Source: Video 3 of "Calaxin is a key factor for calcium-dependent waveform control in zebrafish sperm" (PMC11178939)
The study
The authors strip the membrane from zebrafish sperm with detergent, reactivate the flagella with ATP and ADP at set calcium levels, and film them to test how the calcium-binding protein Calaxin and the axonemal dyneins act on the waveform.

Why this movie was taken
Armc4−/− sperm were already known to lack outer arm dynein but keep inner arm dynein, so they allow the flagellum to be studied without outer arms. Six panels of demembranated armc4−/− sperm, phase contrast, 100x objective, no fluorescent marker. Top row: EGTA (calcium chelated); bottom row: CaCl2. The printed labels say 1 mM, but the caption and text say 0.1 mM. Left and middle columns: 50 µM ATP + 50 µM ADP, each panel headed with the authors' motility class. Right column: orthovanadate, a dynein ATPase inhibitor, added (10 µM in the methods). Zebrafish sperm have round heads. Recorded at 100 frames per second; playback speed not stated, no clock. Scale bar 10 µm.

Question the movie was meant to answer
What shape and movement do flagella without outer arm dynein show, and do calcium or blocking dynein ATPase make a difference?

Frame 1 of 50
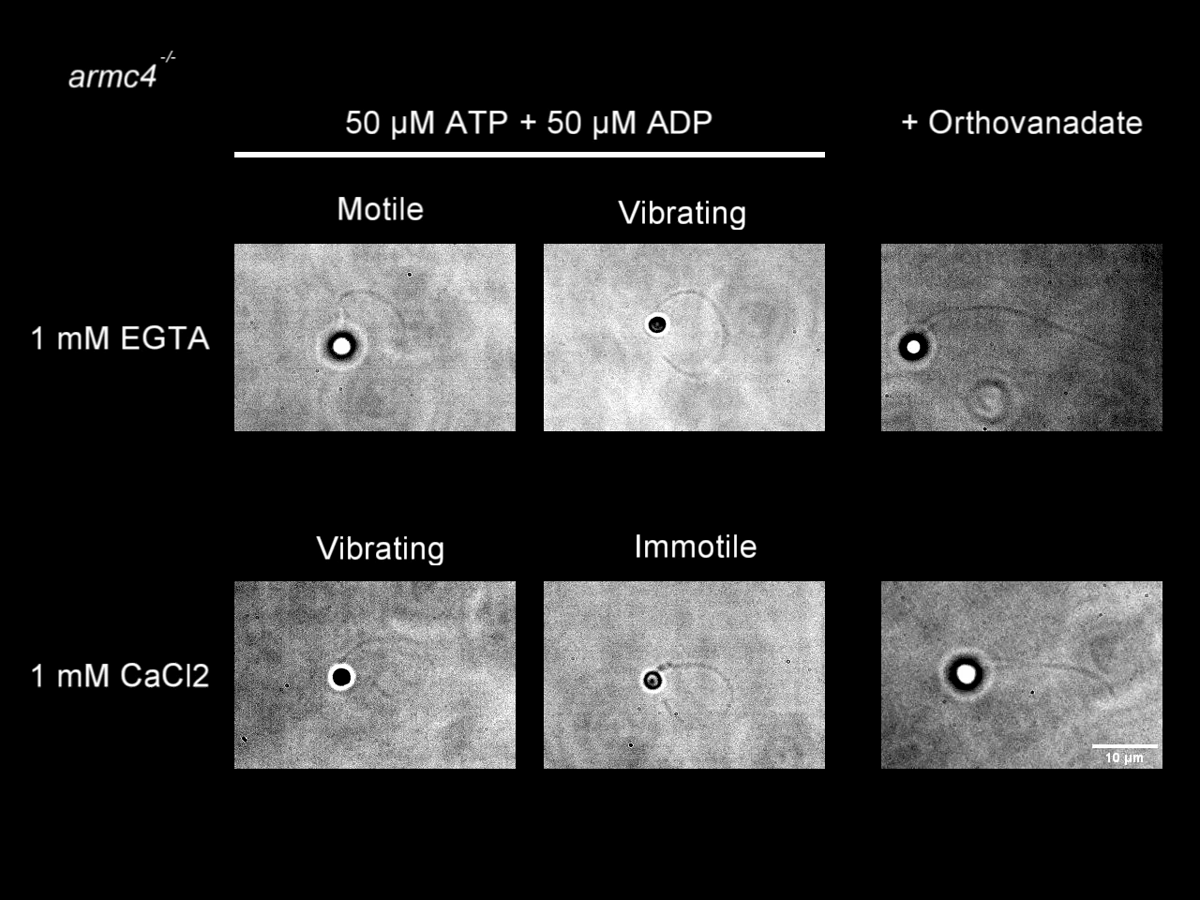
Each cell here is a stripped motor: a round sperm head attached to one axoneme, whose nine doublet microtubules surround a central pair. The membrane is gone, so the bath sets nucleotide and calcium at the axoneme. Normally, outer and inner arm dyneins hydrolyse ATP to slide neighbouring doublets; structural links convert sliding into bending, and alternating dynein activity across the axoneme makes the bend reverse and travel tipward. Outer arms supply much of the power and beat frequency and, in other work, carry the calcium sensor Calaxin. Because armc4−/− axonemes lack outer arms, this experiment asks what inner arms do alone, and whether calcium still matters without that outer-arm route.

With ATP and ADP, the flagella already hold strong one-sided curvature: the vibrating EGTA flagellum and the immotile calcium flagellum both curl into open loops back toward the head side. With orthovanadate, which traps dynein after ATP hydrolysis, flagella are visibly straighter, bending only gently in either calcium condition. This suggests that inner arm dyneins actively sustain the curl through unbalanced sliding, although these are different cells and some curvature could be built into the axoneme. One frame cannot show beating; the motility classes are the authors' labels.

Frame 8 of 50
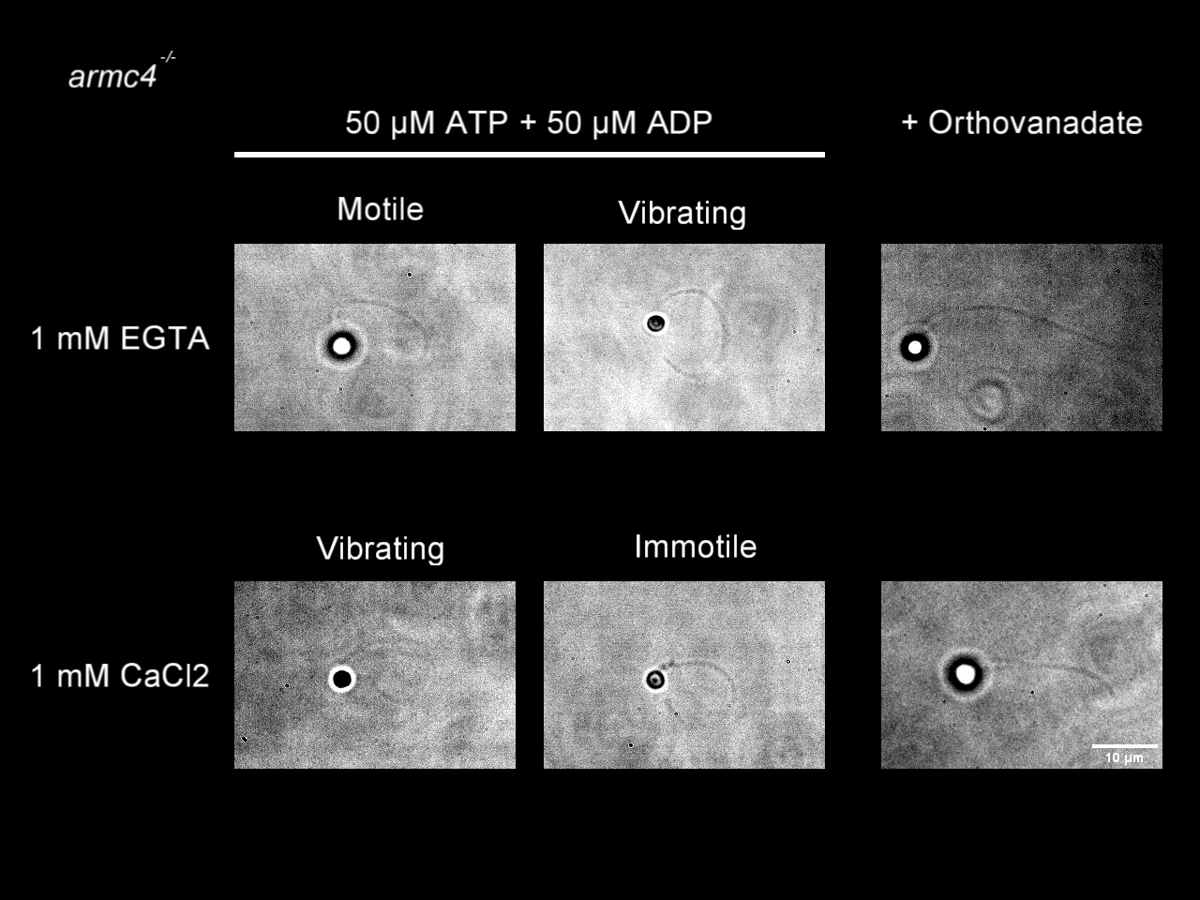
Inner arm dyneins alone can make a bend and send it along the axoneme, as the motile EGTA sperm shows. Its tight arch leaves the head and moves outward while the base leans over toward the curl, so by about frame 6 the flagellum is a low arc with its sharpest bend far out. The base then swings back upright, and by frame 8 a fresh bend has formed next to the head. Active sliding must therefore pass from base to distal region, probably as the balance of dyneins shifts across each stretch of axoneme. All this bending keeps the same sense.

The vibrating EGTA flagellum keeps its wide loop while its head jitters, and the immotile calcium flagellum likewise stays curled. The vibrating calcium flagellum is faint, but it too is a nearly closed loop with its far end back near the head. Dyneins in these three cells may be pulling mainly on one side without the switch that would start a travelling bend.

Both orthovanadate-treated flagella keep their gentler curves, as expected when dynein cycling is blocked. Stillness alone thus does not reveal the motors' state: axonemes without a beat can be either strongly curled or nearly straight.

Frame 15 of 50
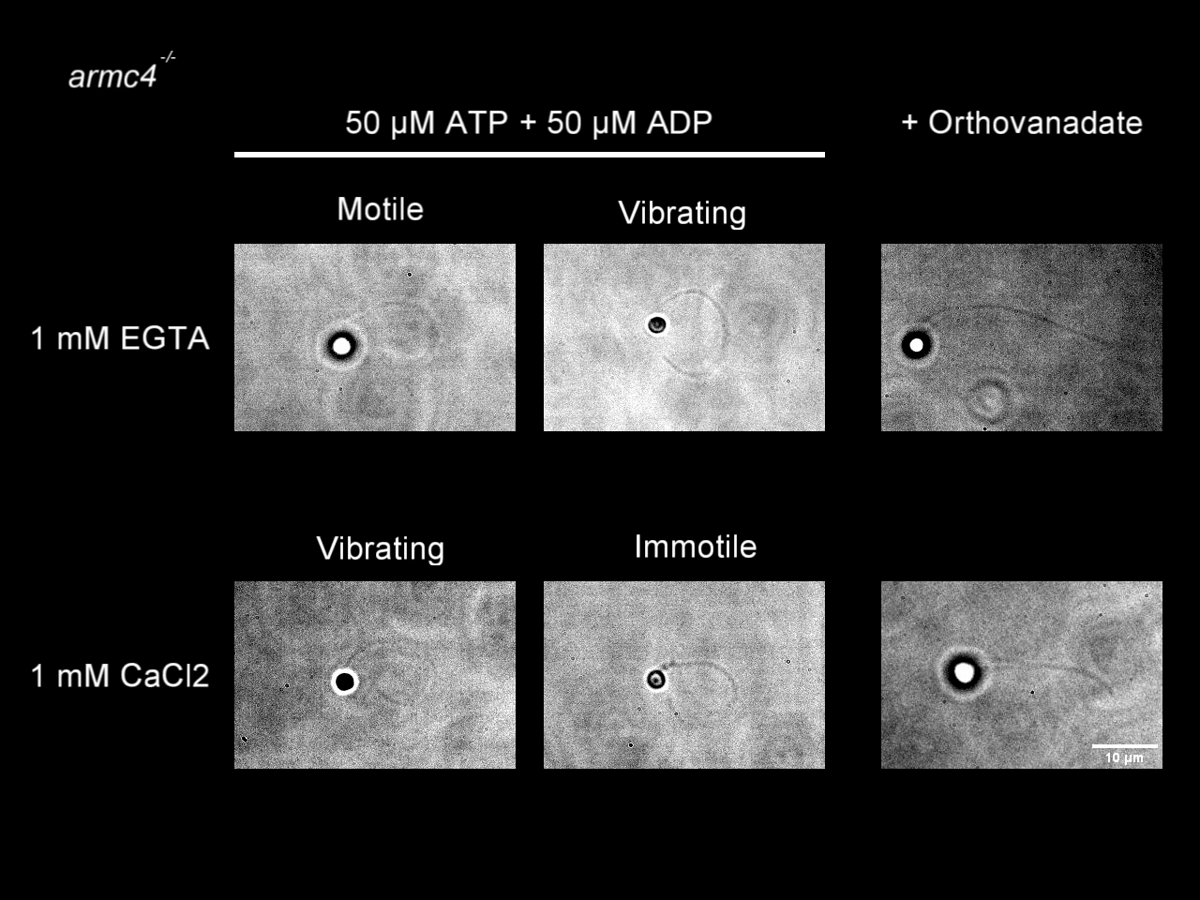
Inner arm dyneins in the motile EGTA sperm repeat the same bend. The fresh basal bend draws the flagellum into a tight arch close beside the head near frame 11, about ten frames after the first one. The base then leans over toward the curl, and the arch opens into a rounded curl whose sharpest bend lies well out along the flagellum. The bend is therefore moving tipward for the second time. Behind the departing arch the basal stretch merely straightens, so dyneins on the opposing side, or elastic links, remove the bend without clearly overcoming it.

The vibrating calcium flagellum holds its loop while the whole cell drifts. Here one-sided sliding probably dominates, and I see no bend passing along it.

The vibrating EGTA loop and the immotile calcium curl also keep their shapes. Both orthovanadate flagella stay gently curved while their heads jitter slightly, so small head shifts can be Brownian motion and are weak evidence of dynein activity. The vibrating EGTA head does shake more than the others, which may reflect small unproductive changes in dynein force.

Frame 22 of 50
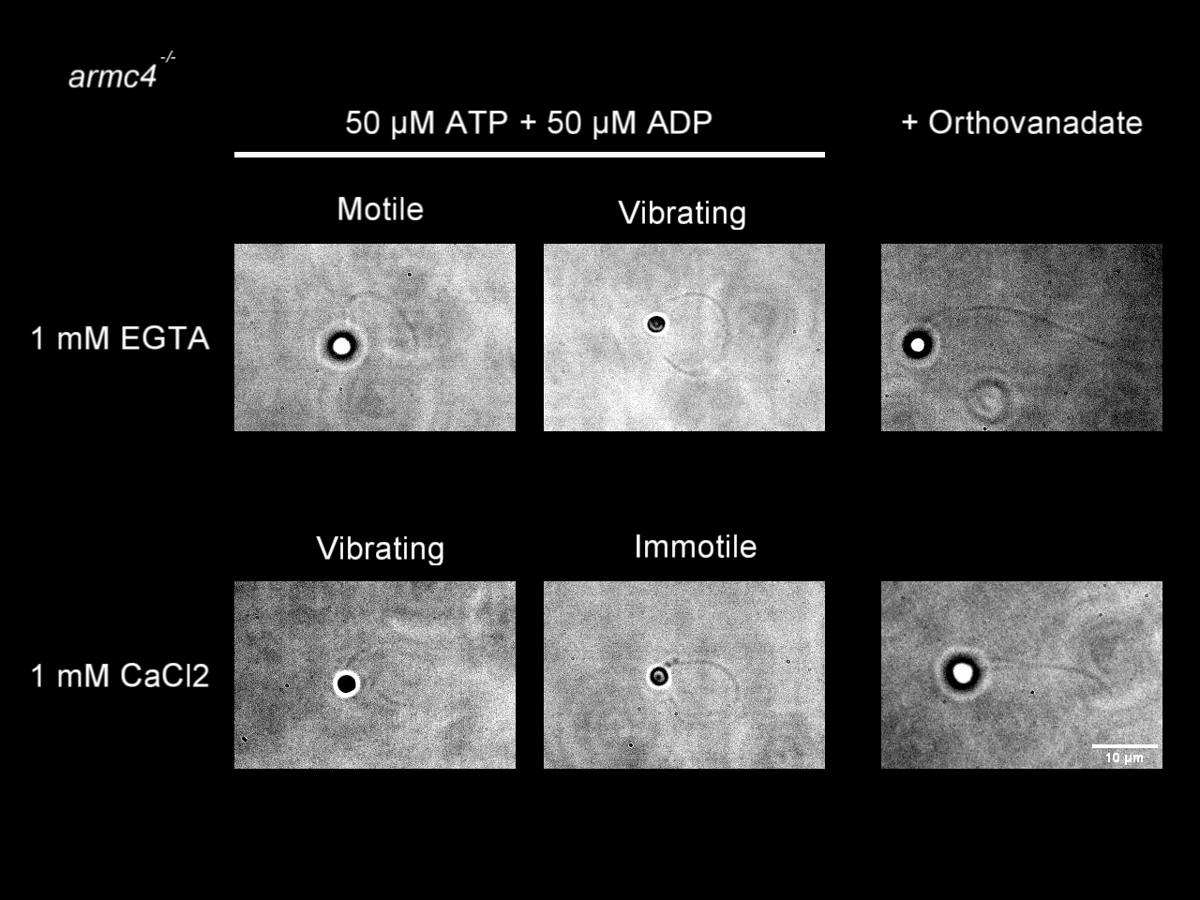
Inner arm dyneins in the motile EGTA sperm complete another round, and now two bends share one axoneme. Around frames 18 to 20 the base has swung upright and made a new bend beside the head while the previous one still sits near the far end, with a straighter stretch between them. Two bends of the same sense, separated in space, show that the bend travels; the flagellum is not simply curling and uncurling as a whole. By frame 22 the steep arch stands beside the head again, about eleven frames after the last, or roughly 9 Hz if every recorded frame was kept. Because curvature stays on one side, each cycle probably strengthens and relaxes a sustained bend. Without outer arms, then, rhythm and propagation remain possible, at least with calcium chelated.

The vibrating EGTA axoneme holds its wide loop, showing that retained curvature does not guarantee rhythmic switching. Its head shakes about 0.2 µm from frame to frame, more than in the calcium or vanadate cells, but no bend runs along its flagellum.

Both calcium flagella keep their curls as the cells drift, and both vanadate-treated flagella stay gently curved with some head jitter. A bend travelling along the axoneme, more than head displacement, is the useful sign of motor cycling.

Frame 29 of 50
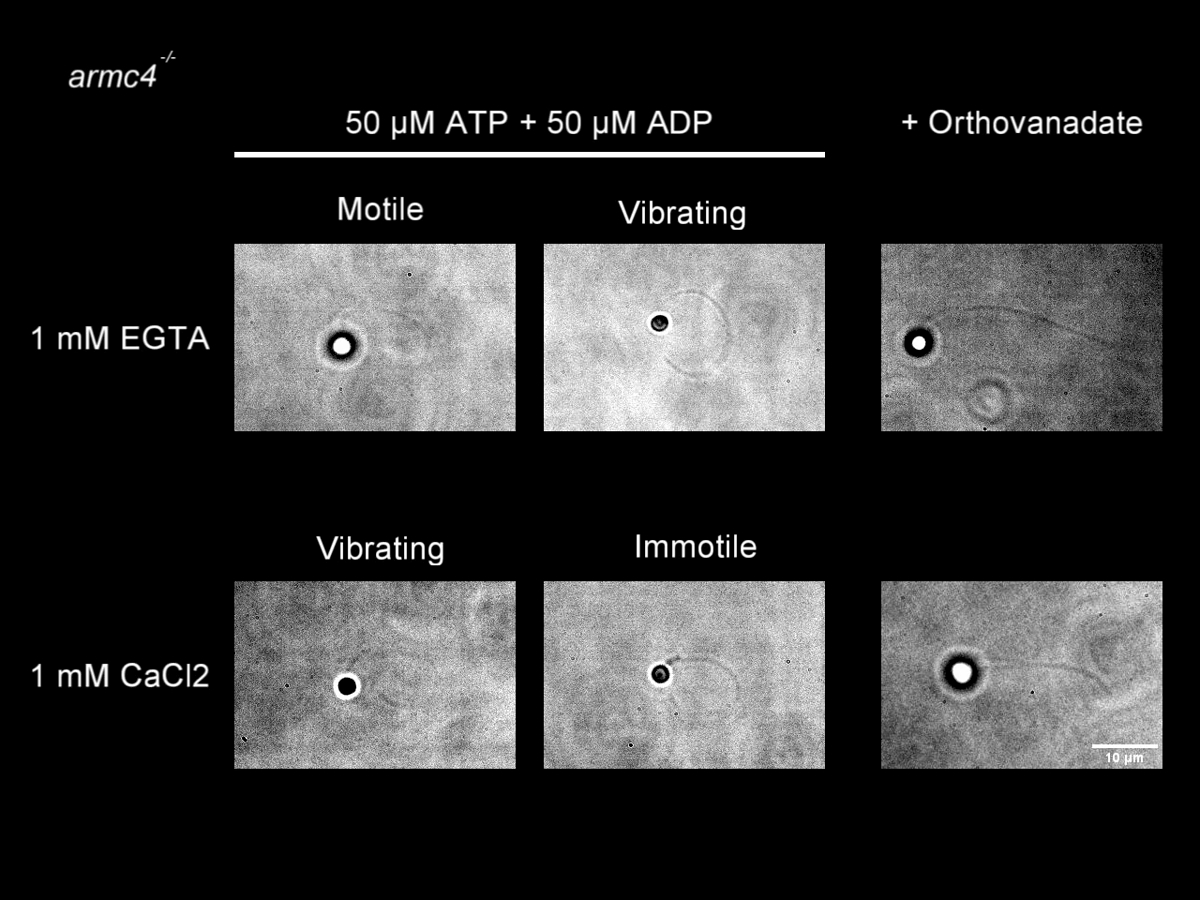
Inner arm dyneins of the motile EGTA sperm carry on the same cycle. From its steep arch, the axoneme sends the curvature outward as the base leans over toward the curl, giving a low arc with a distal bend around frames 26 to 28. By frame 29 the base has swung upright again and a new bend is starting. The same shape was present about 22 frames ago, which fits two rounds of the roughly eleven-frame cycle. Slow beating is expected with little ATP and no outer arms, but this movie cannot separate those causes; in swimming zebrafish sperm, losing outer arms also slows the beat while leaving the waveform mostly normal (PMC10139691).

The head of this sperm stays fixed to within a few hundredths of a micrometre, far stiller than the heads of the other five cells, so it is stuck, probably to the glass. Its lack of progress therefore says nothing about how much thrust inner arms can give.

The vibrating EGTA sperm has the same genotype and bath, yet keeps its loop. Axonemes lacking outer arms may therefore sit near the threshold for oscillation, where small differences between cells decide whether sliding switches or stalls. Both calcium flagella also hold their curls, and both vanadate-treated flagella remain gently curved.

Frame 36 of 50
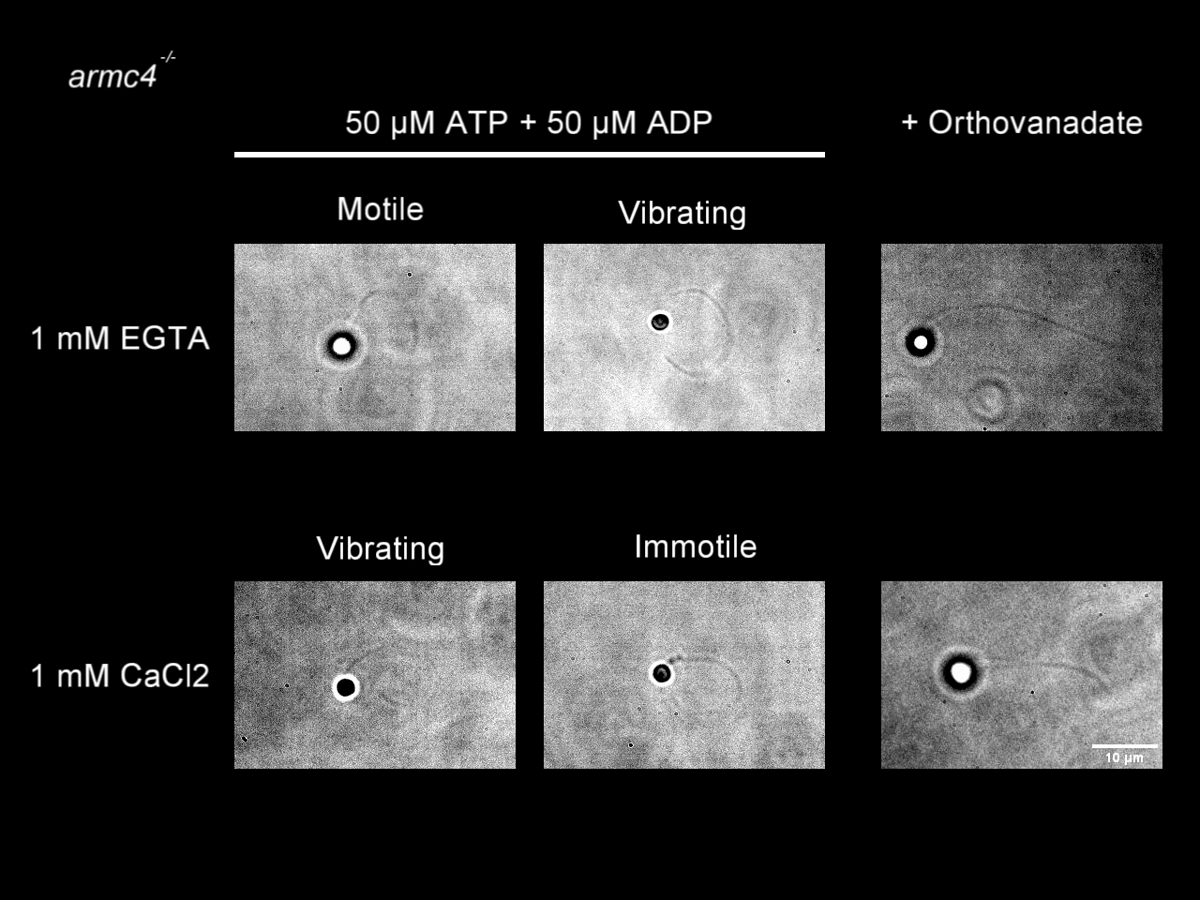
Inner arm dyneins in the motile EGTA sperm build the next bend at the base of the axoneme. With the base swung fully back, the low arc rises into a steep arch beside the head by about frames 32 to 34, some eleven or twelve frames after the previous one. The previous bend is still passing through the far end of the flagellum meanwhile. By frame 36 the base has begun to lean over toward the curl, carrying the arch away from the head. The base swings back and forth about equally fast, roughly five to six frames each way, so bend formation and release look evenly timed. Sliding near the head probably alternates smoothly, and the bend then spreads through neighbouring dyneins and elastic links. The basal stretch straightens behind the arch, but any opposite bend is slight and confined to the first few micrometres, so the rhythm still rides on one-sided curvature.

In calcium, the vibrating flagellum keeps its rounded loop with no travelling bend. The vibrating EGTA and immotile calcium flagella stay curled, and both vanadate-treated flagella remain gently curved. Comparing single cells cannot show how often calcium prevents beating.

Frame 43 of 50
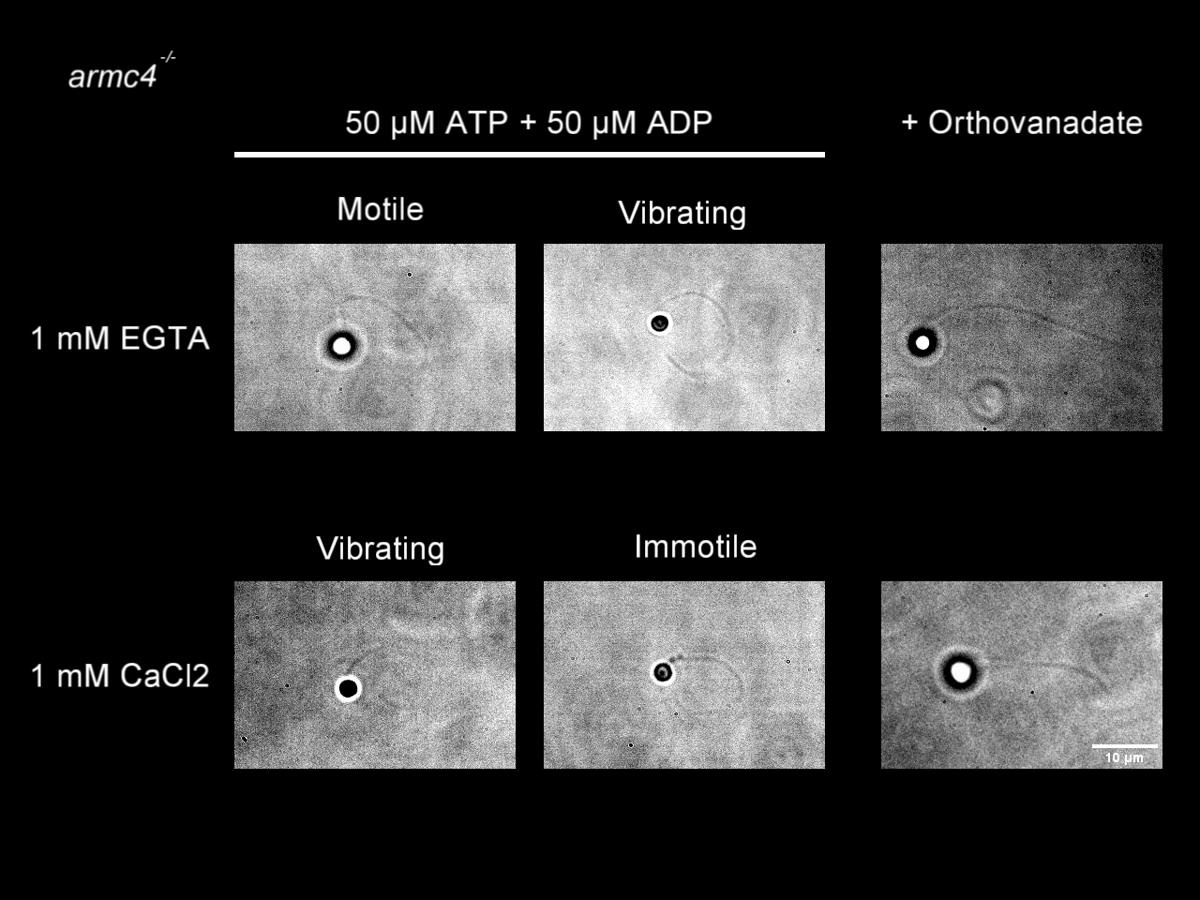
Inner arm dyneins in the motile EGTA sperm finish one bend and begin the next. The arch moves out into a wide distal curl by about frame 39, with the base leaning far over toward it. The base then swings upright, and by frames 41 to 43 a new sharp bend stands beside the head while the older one persists toward the far end, leaving a broad arc between them. The new bend arrives when the eleven-frame cycle predicts, so the oscillator is keeping time. Curvature keeps the same sense along nearly the whole flagellum, so dyneins on the opposing side probably reduce the bend without overcoming it, or elastic links recoil as the active side lets go.

The vibrating EGTA and immotile calcium axonemes hold their curls. The immotile cell has drifted about 2 µm since the start with its loop unchanged, so its motion is that of a passively carried cell. The vibrating calcium sperm drifts as far and likewise keeps its loop. Both vanadate-treated flagella stay gently curved, consistent with blocked dynein cycling.

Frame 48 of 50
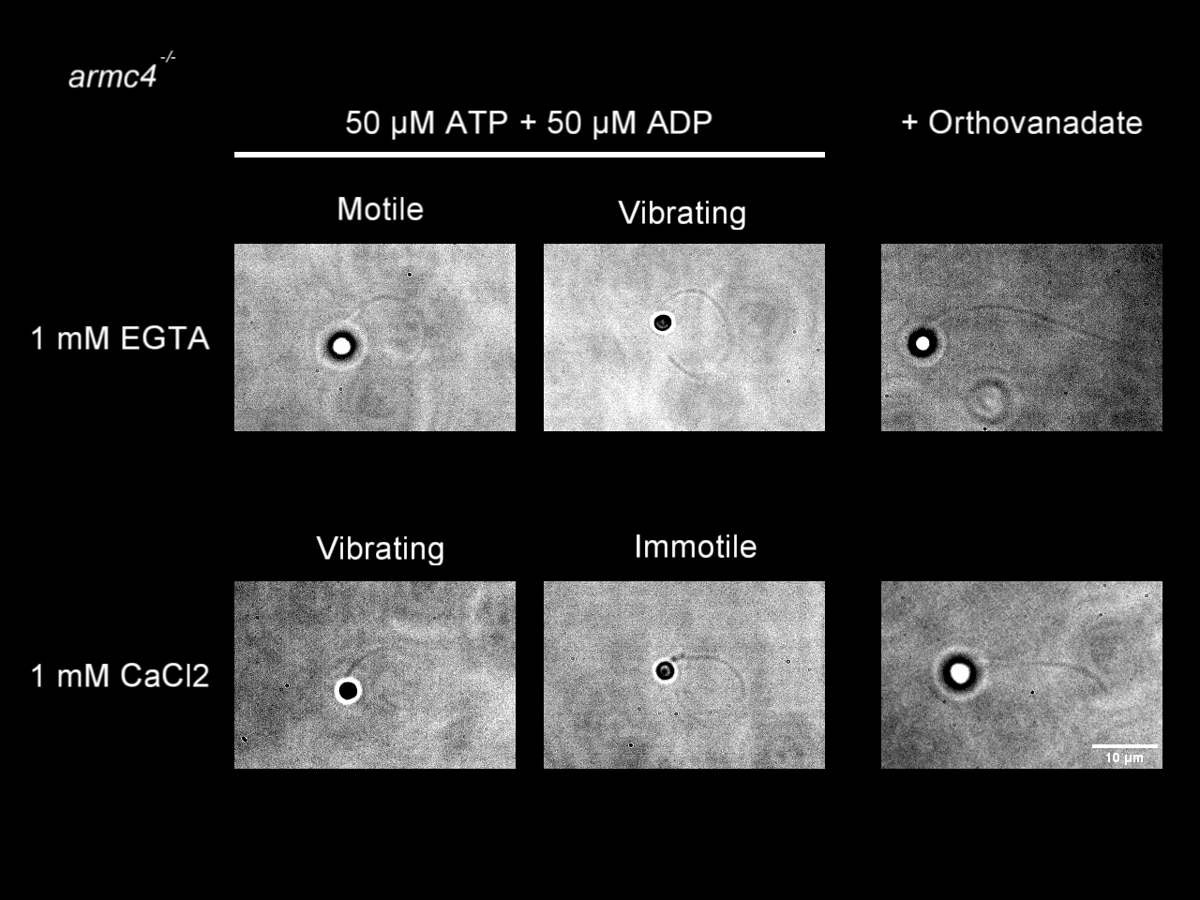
Inner arm dyneins in the motile EGTA sperm send another bend outward. The base, already upright, carries a narrow arch around frames 44 to 46; the base then leans over toward the curl, and by frame 48 the arch has broadened into a rounded curl lying farther from the head. The steep arch has now recurred every ten to twelve frames from the start, a steady beat of about 9 Hz. Repeated bending of the same sense shows that inner arms can both start and propagate bends while riding on a lasting one-sided curve.

The vibrating EGTA axoneme keeps its loop while its head shakes, and the vibrating calcium flagellum keeps its rounded loop without a travelling bend. The immotile calcium curl persists, as do both gentler vanadate shapes. In these cells, strong curvature therefore goes with available dynein ATPase activity, whereas rhythm needs an added switching step. Whether calcium suppresses that switch requires counts across many sperm.

